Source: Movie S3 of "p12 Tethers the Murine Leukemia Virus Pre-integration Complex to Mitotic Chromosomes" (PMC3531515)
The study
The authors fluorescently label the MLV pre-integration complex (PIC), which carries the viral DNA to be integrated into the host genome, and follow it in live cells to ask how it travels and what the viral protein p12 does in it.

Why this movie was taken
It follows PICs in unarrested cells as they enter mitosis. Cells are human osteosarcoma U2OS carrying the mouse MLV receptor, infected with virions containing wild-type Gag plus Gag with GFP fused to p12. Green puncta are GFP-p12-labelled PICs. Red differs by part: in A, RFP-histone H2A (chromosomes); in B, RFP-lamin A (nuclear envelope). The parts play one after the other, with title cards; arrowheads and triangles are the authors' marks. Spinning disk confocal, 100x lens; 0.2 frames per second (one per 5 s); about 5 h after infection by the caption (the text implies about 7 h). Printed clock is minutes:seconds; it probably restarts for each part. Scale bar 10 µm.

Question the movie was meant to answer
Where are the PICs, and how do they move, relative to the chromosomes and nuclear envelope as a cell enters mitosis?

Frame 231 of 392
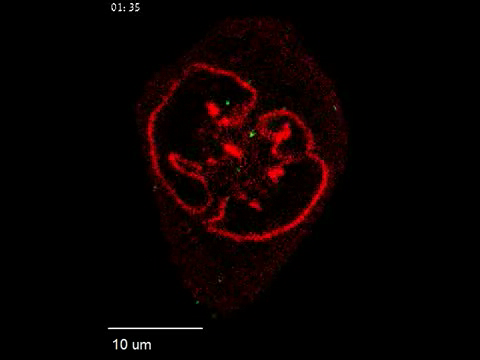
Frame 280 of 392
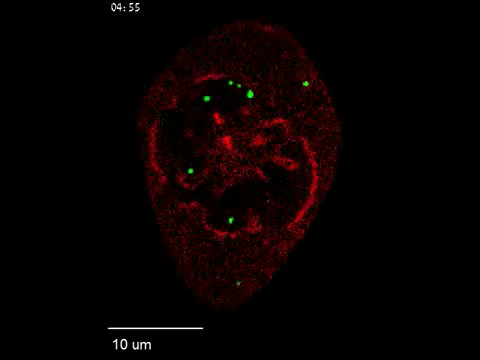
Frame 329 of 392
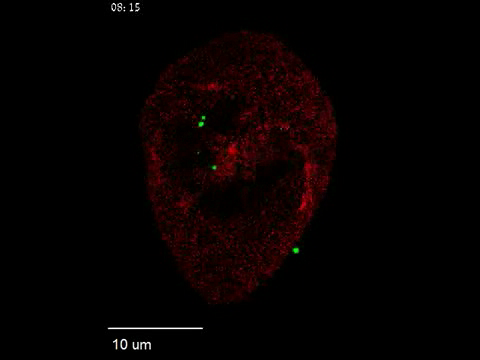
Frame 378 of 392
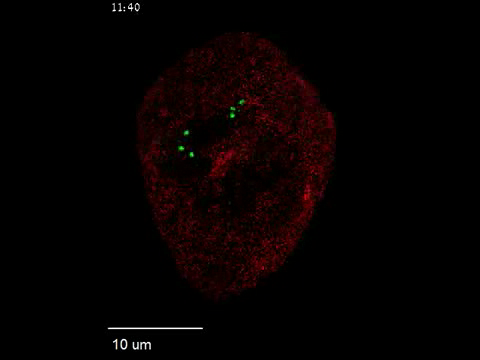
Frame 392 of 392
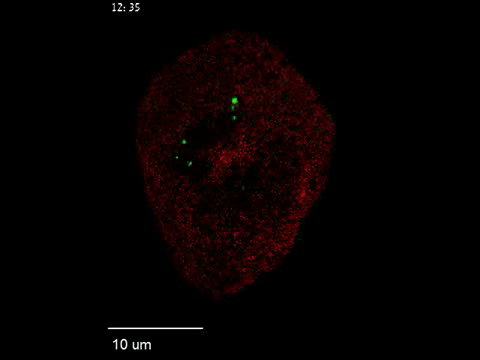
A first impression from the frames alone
PICs end up on the side of the nucleus where the lamina opened first. Seen: the cleft-facing wall and upper rim open first (about 02:00-02:25) and the left folds break early, while the right-flank lamin A arc lasts longest. The retained bright puncta sit along the upper and left parts of the territory, and at the end all six clear puncta border the upper-left dark zone. The large dark zone beside the right flank holds only faint, passing specks. Inference: PICs may bind the first chromosomes they can reach and then stay, so the order of lamina opening could bias which chromosomes receive viral DNA. Alternatives: PICs were already unevenly distributed in the cytoplasm, or the right-side PICs lie out of plane. The notes describe entry and retention but not this asymmetry.

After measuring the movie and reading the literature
One-sided virus settling in one cell, unproven
In one dividing cell the bright virus particles still in view at the end lie on the upper-left chromosomes, but at least one bright particle had also settled for over three minutes on the lower right, and a single cell in one optical plane cannot show whether the order of envelope opening decided where particles settled.

First, what cannot be tested: there is no z-stack of this cell, and no second cell with a lamin marker at breakdown. Everything below is 1 cell in one plane.

A murine leukemia virus PIC can reach chromosomes only when the nuclear envelope opens. The first reader noticed that particles seem to finish on the side where the lamina opened first, and suggested that opening order might choose the chromosomes that receive virus.

The lamina part holds. The upper-left rim gaps at f237, the upper and bottom-right rim at f245, the bottom at f247, the left flank at f252, the right flank only at f287. The bright puncta in the last frames do lie on the upper-left chromosome mass.

The particle part holds only for the end. Of five early stable puncta, four were upper or left and one, as bright as any, sat at the bottom of the right-hand lobe for f248-298, about 3.4 minutes, before leaving view. A faint spot deeper in the right lobe stayed in place during f277-301, and one was there again at f309-325. Published Fig. 3 shows a right-side punctum at 12:14 and a stationary lower-right one at 12:34/12:39, weak in the movie. The left flank also lasted (59% visible at f340), beside the final left cluster. The final bright puncta form two clusters.

The direct test, entry position against local lamin opening, gives p=0.18 with one map and 0.14-0.55 with a better, drift-tolerant one. The trend is in the predicted direction but not significant, with four or five positions. End-state asymmetry is p=0.0014 if six puncta are independent, 0.11 with clusters counted once and the figure's right-side puncta included.

Two rivals are weakened: dark chromatin areas are similar on both sides, and before breakdown the lower-right cytoplasm had more detections, 73 against 44, with the extracellular particle already excluded. During f235-260 this reverses, 16 against 42, so supply during breakdown remains possible.

Local access is sensible for three of five early puncta, including the bottom-right one, and 0 bright PICs docked beside the two latest-opening sectors. That kernel, docking as the envelope opens, is the authors' own. They mark gaps but do not analyse sides. Zero of 12 mitotic chromosome groups in S2 and S4 were significantly one-sided, with low power. Searches found no study of opening order.

Verdict: the asymmetry is real only for the bright puncta at the end of one movie. Cause is untested; a small single-plane sample is my best explanation (about 65%).

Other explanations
R1, local access (first gap, first docking), about 20%. For: 3 of 5 early puncta appear beside early-opening rim, (240,86) f239, (251,95) f242 and the bottom one f248, with local opening to 50% at f240-245; the bottom one fits this general form although it contradicts an upper-left bias. Authors' triangles mark gaps nearby. Against: the upper-left punctum is at (202,75) by f237-241 under rim whose local opening is f270-278; it could have entered through the nearby upper-left gap (f237) or out of plane. Most sectors gap by f258, so matches are easy.

R2, uneven cytoplasmic supply before breakdown, about 15%. Detections in the cell f208-234 by quadrant: right 14, up 25, left 19, down 59; per 1000 px 3.3, 2.8, 7.5, 7.0; upper-left half 44, lower-right half 73. The extracellular punctum at (314,250) is not in these counts (0 of 14 detections in the mask). So supply before breakdown does not favour the upper-left as a whole, though the right quadrant is poor. During f235-260 cytoplasmic detections are 42 upper-left, 16 lower-right, which does favour it. These are detections, not particles.

R2b: a bright punctum in the central pocket (236,174) is lost near f232 and one appears at (200,179) at f238. If they are one particle, the left PIC came from the pocket, not the outer left rim; the track is broken.

R3, compression or display hides right-side PICs: partly true.

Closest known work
Nearest, opened: PMC3531515 (source). Same cell and movie; docking coincides with breakdown, envelope as barrier. Left as new: only the question whether opening order biases position, which this movie cannot answer. PMC6021111 (opened, passages): p12 tethers CA-containing PICs to nucleosomes when the envelope breaks down; no side or order analysis in those passages. PMC3814599 (opened, passages): review, MLV enters when the envelope dissolves; no local-gap bias found in those passages. PMC9868124 (abstract only): papillomavirus L2 tethers genomes to mitotic chromosomes; other virus, no opening-order test in the abstract. PMC6634967 (abstract only): actomyosin on envelope remnants gathers chromosomes after breakdown; no virus. Searches in checks found no test of opening order against PIC position.

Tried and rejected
Polar lamin kymograph about one centre: rejected, concave nucleus. Fixed 15-px window t50 map: misdates the moving right flank (f250); test repeated with a drift-tolerant map, same conclusion. 'No chromatin in plane on the right': rejected. 'Right-side specks are compression noise': rejected for the (268,200) spot. My earlier worry that the extracellular punctum inflated the lower-right supply: rejected, it is outside the mask. A check tracks at (160-174,61-72) and (233-237,62-63) are authors' triangles. A check rows for captions or scale bars, including (363,47), (354,46), (478,167) and (140,290), are excluded; my first draft had let caption rows into the range. Part A: 3 docked puncta, too few.

